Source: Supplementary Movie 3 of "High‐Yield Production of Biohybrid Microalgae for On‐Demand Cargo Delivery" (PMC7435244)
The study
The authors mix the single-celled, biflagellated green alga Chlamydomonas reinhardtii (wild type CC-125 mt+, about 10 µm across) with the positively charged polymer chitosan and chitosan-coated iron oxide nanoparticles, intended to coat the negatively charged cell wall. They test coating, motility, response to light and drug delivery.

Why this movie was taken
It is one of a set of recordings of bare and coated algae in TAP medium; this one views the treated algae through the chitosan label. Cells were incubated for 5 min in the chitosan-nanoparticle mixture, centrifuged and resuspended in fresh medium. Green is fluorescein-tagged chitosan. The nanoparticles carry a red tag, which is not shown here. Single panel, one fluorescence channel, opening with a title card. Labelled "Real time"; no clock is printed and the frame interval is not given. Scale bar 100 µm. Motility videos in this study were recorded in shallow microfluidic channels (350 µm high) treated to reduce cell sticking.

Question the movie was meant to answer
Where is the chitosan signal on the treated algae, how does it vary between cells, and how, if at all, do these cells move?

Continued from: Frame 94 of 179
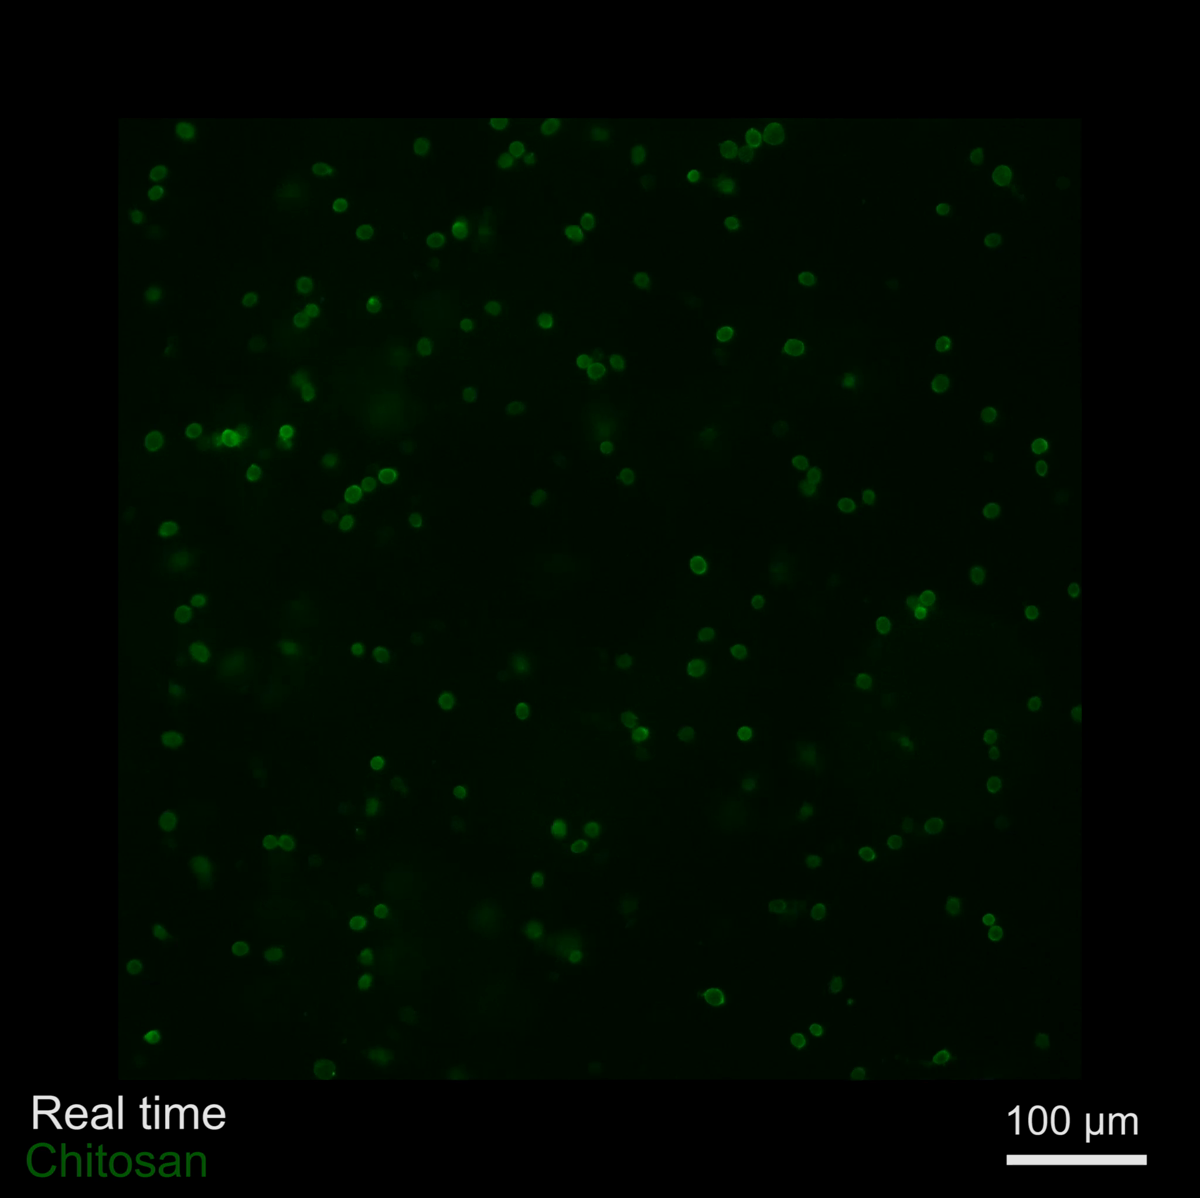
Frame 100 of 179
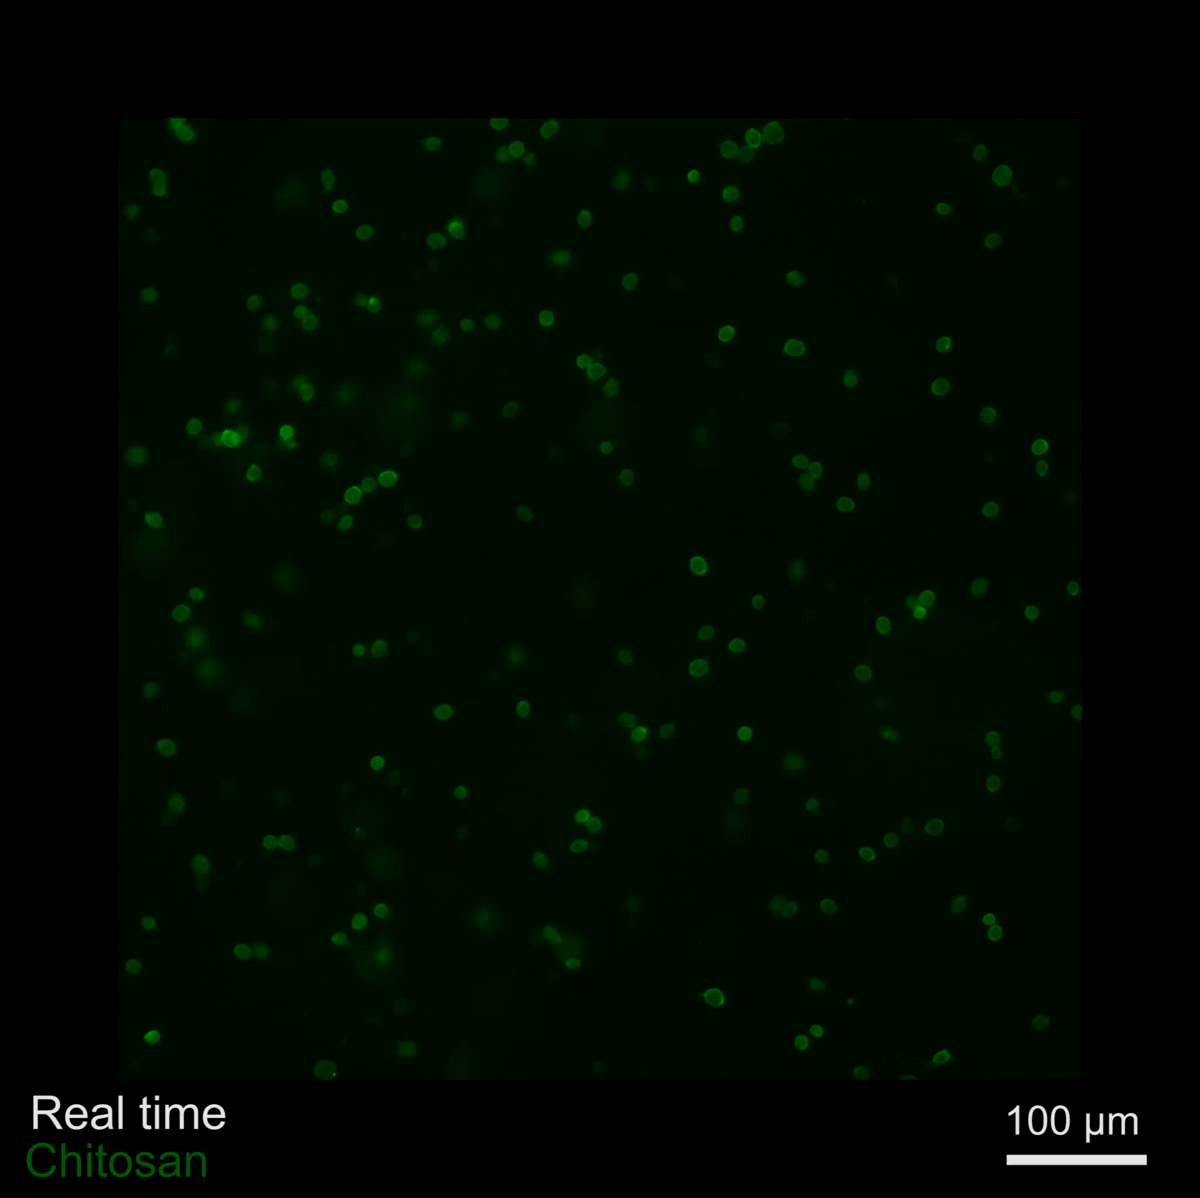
Contact between coated algae remains mostly fleeting, though one pair now looks attached. Near the top, two touching rimmed cells overlap briefly, then one blurs and travels about 20 µm away, so their chitosan coats did not lock them together. Beside a still pair above centre, a third cell swings around its neighbour over a similar distance.

In contrast, two touching cells in the upper left turn through roughly a quarter turn while their shared centre barely moves. Bridging by chitosan or incomplete daughter separation could make them rotate as a unit, probably driven by their flagella, though cells circling closely would look alike.

New contacts also form: a swimmer in the lower middle covers about 20 µm and meets another cell; whether they stick is unknown. Motility continues at a similar pace, and in-focus movers still carry chitosan. The diagonal row of three remains fixed.

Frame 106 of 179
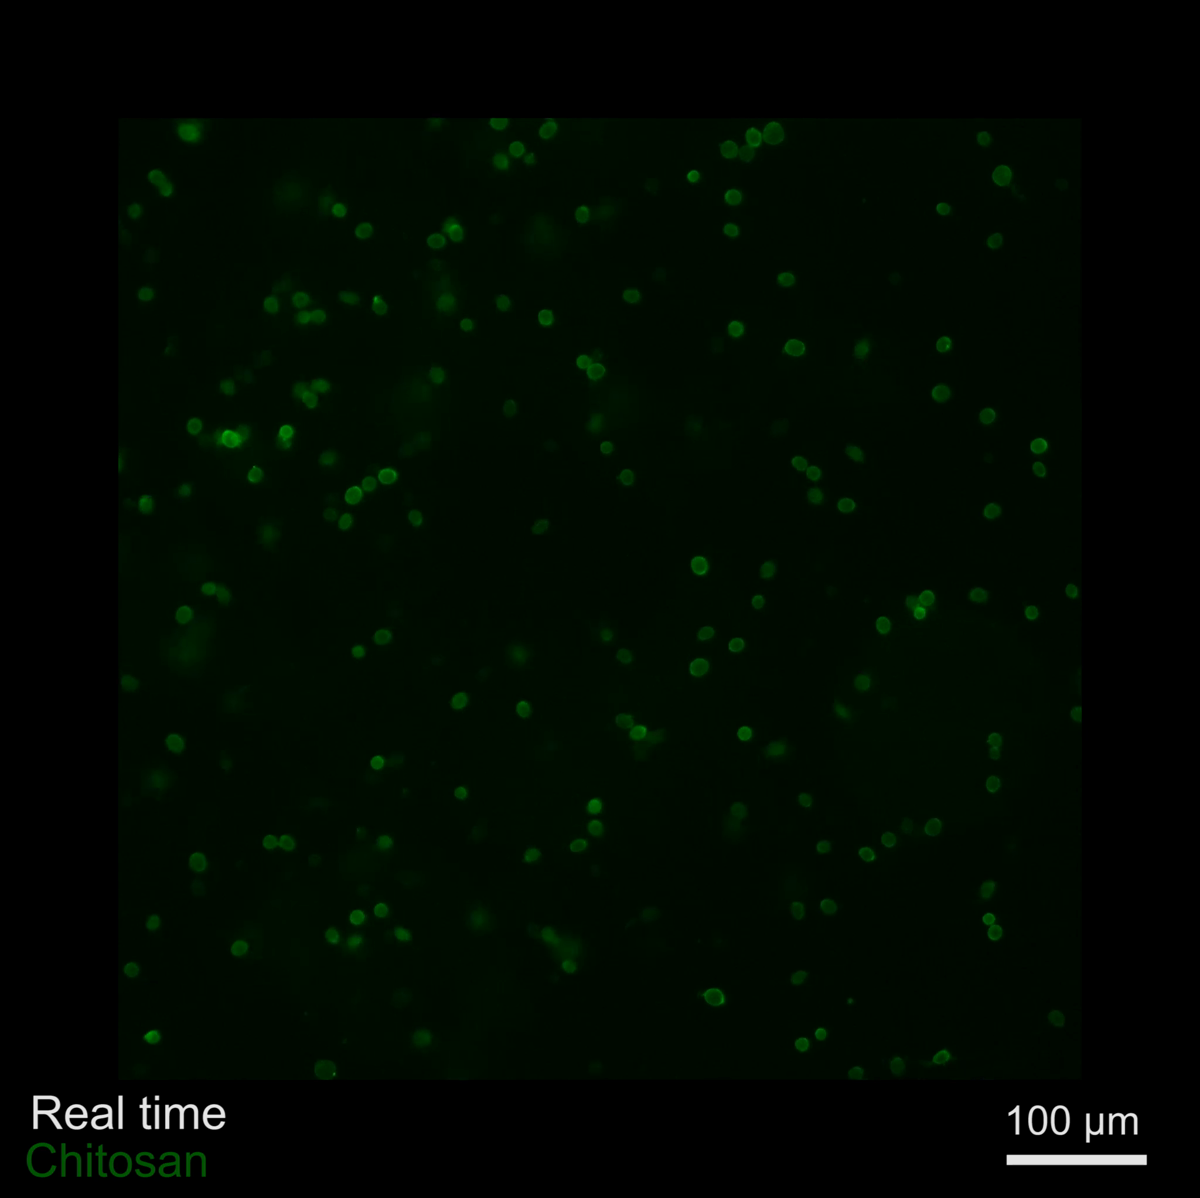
The coated algae keep meeting and parting, mostly without sticking. The cell that had swung around its neighbour beside the still pair above centre now swims about 28 µm away and blurs, so that contact was temporary. Right of centre, one member of a tight trio moves off by roughly 10 µm while the other two hardly move. On the left side, a blurred cell swims about 28 µm, sharpens as it enters the focal plane and ends beside a rimmed neighbour.

Some cells swim in circles rather than travelling on. Left of and just above centre, with open space around it, one has traced most of a loop of about 10 µm radius since frame 82 and stayed near the focal plane. Unequal thrust from the two flagella would turn a cell this way; in other work, mutants with a single flagellum rotate with little translation (PMC12053360). A helical path seen nearly end-on, or swimming close to a wall, could look similar.

The touching pair in the upper left turns by a further 50° or so with little travel, at a spacing of about 11 µm. It could be joined by chitosan or unfinished separation and turned by unseen flagella. It, the diagonal row of three and the bright cluster are the stronger candidates for lasting attachment. Chitosan rims persist on in-focus movers.

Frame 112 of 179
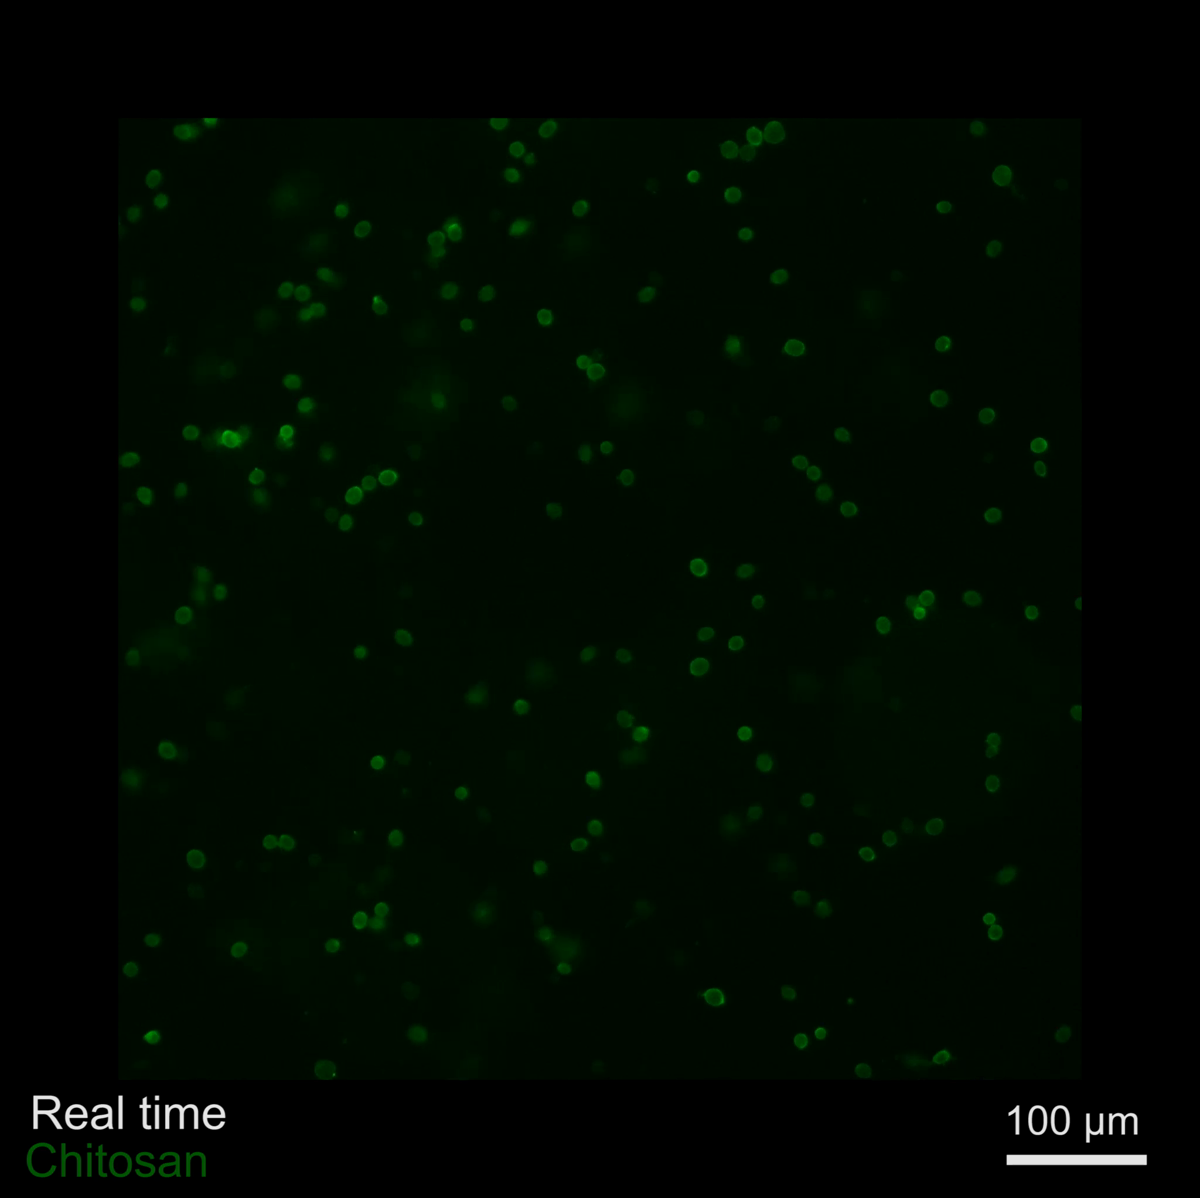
Several touching coated algae come apart, so chitosan-mediated bridging weakens further as the explanation for contact. Near the upper-left corner, a pair opens from about 10 to 17 µm between cell centres. These cells were probably touching or circling rather than joined. In the trio right of the bright cluster, two cells overlap and then separate clearly, while the third can no longer be told apart. Below centre, the upper cell of a stacked pair swims about 19 µm away from a partner that stays put, showing that one cell's thrust does not drag its neighbour along.

Contacts also form. In the upper left, a swimmer closes on a rimmed cell from about 22 to 13 µm between centres and now touches it, so these two are not undivided daughters. A blurred swimmer in the lower left travels about 20 µm and reaches two rimmed cells, though sticking cannot be judged yet. The close pair just below the new couple turns by only about 15-20° without parting. It, the diagonal row of three and the bright cluster remain candidates for attachment.

Clear movers cover about 12-26 µm and still carry chitosan, much as in earlier intervals, so there is no sign of slowing.

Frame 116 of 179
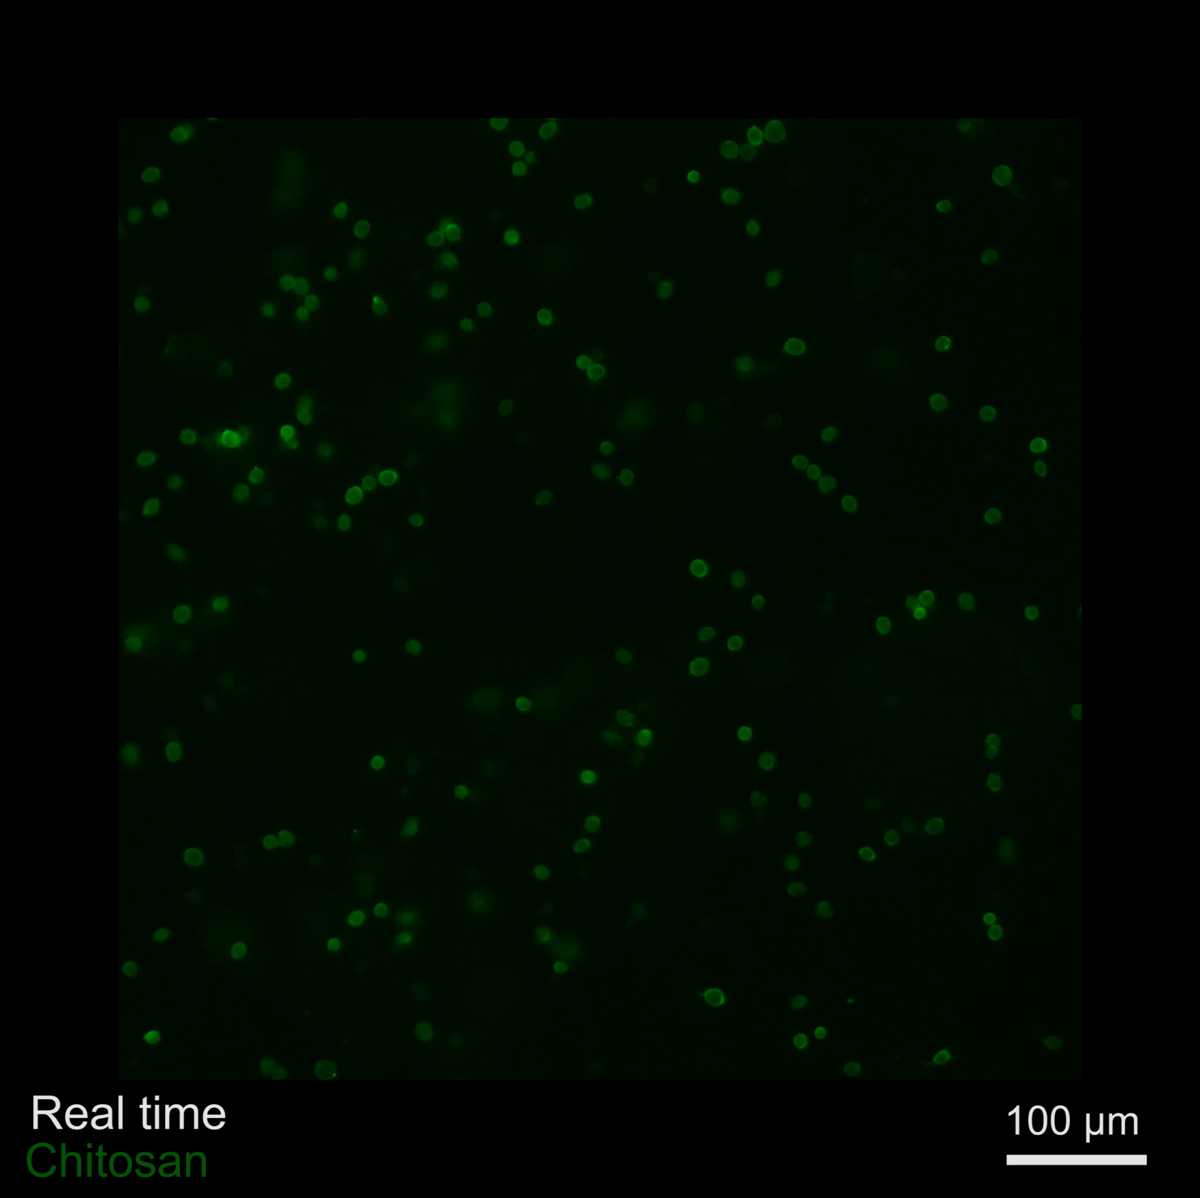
Coated algae keep breaking contact under their own power, further weakening bridging by chitosan as a general outcome. In a group near the left edge, the upper cell swims about 25 µm away while its rimmed neighbour stays put. In the lower left, the blurred swimmer that had reached two rimmed cells has moved on by about 20 µm, so it did not stick. Overlapping cells in the upper left also part, and a blurred cell leaves its stationary, spot-bearing neighbour by roughly 10-13 µm.

One touching pair in the upper left again turns, by roughly 25°, and could be joined by chitosan or incomplete daughter separation. The couple just above it stays in contact too; since those two cells met only around frame 110, adhesion or lingering, rather than unfinished division, must explain it. Below the bright cluster, another blurred swimmer is drawing up beside a still, rimmed cell. Right of centre, a cell closes on two still neighbours, but attachment is unproven. The diagonal row of three and the bright cluster hold.

Chitosan rims persist, and 25 µm in four frames shows that the fastest coated cells still swim vigorously.

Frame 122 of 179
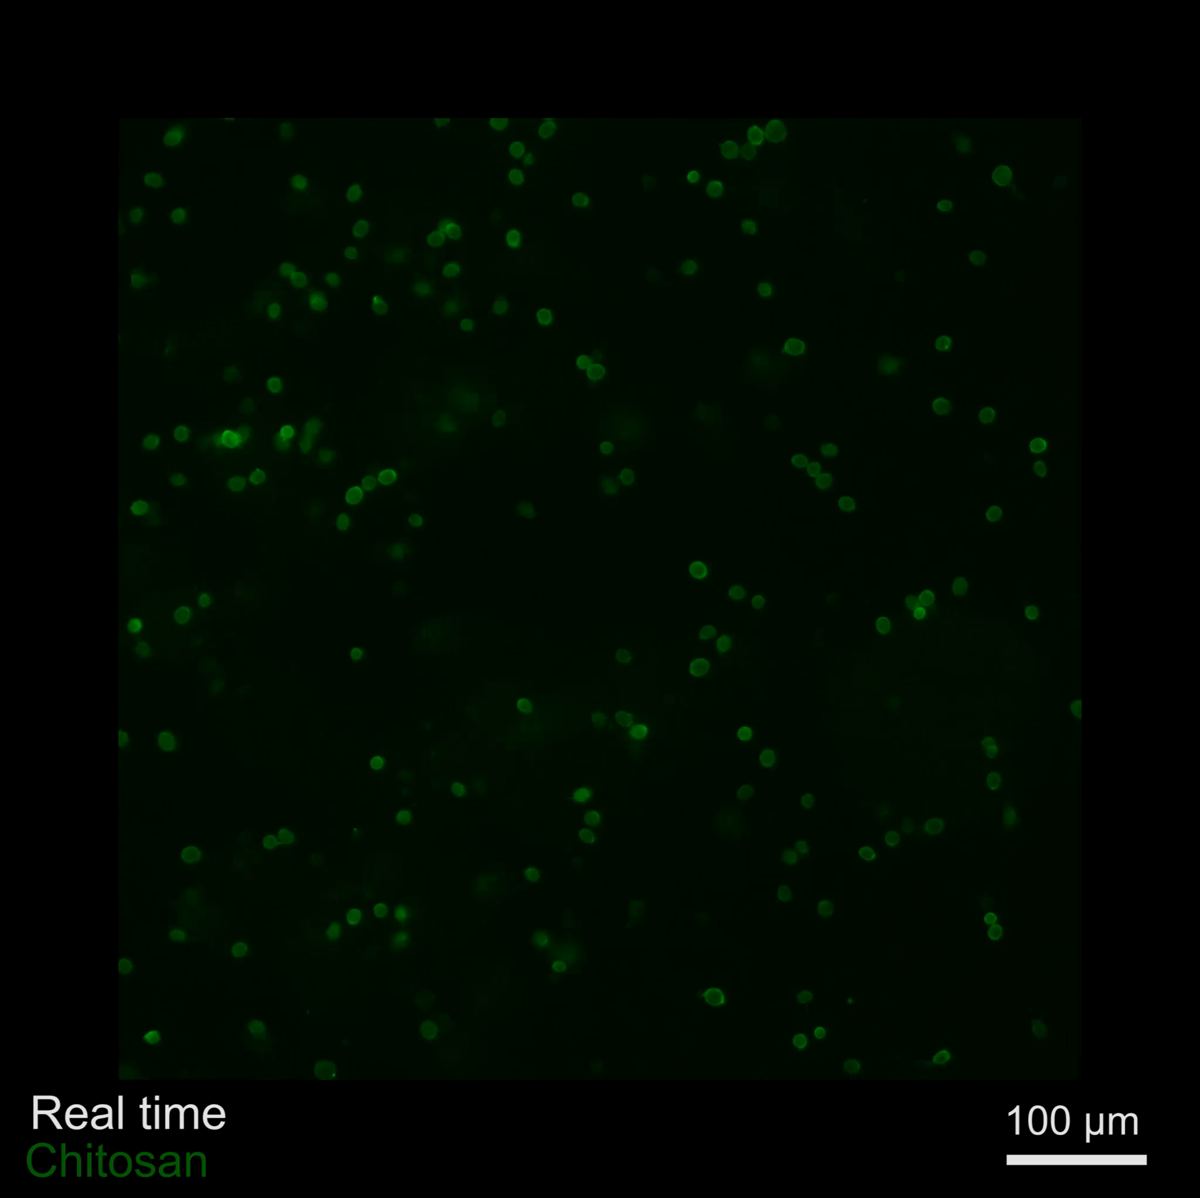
Coated algae keep swimming on separate headings and through the depth of the channel. Above centre, one rimmed cell travels about 23 µm, while another left of centre covers roughly 18 µm and steadily dims as it blurs out of the focal plane. The opposite happens in the upper left, where an elongated haze condenses into a compact chitosan-labelled cell. At the left edge, a bright blur resolves into two separate bodies, so overlap in depth can mimic a single heavily loaded cell or an aggregate.

Contacts remain dynamic. Below the bright cluster, the arriving swimmer has come into focus and settled about 15 µm, centre to centre, from the still, rimmed cell it approached, so a moving coated cell can at least pause beside a fixed one. In the upper left, the two cells that met around frame 110 shift roughly 7-9 µm together without parting, making attachment more plausible, though weak local flow could also carry them. Below centre, one cell moves about 16 µm from its group. The fixed row of three and the bright cluster hold, still candidates for adhesion. Chitosan persists on in-focus swimmers.

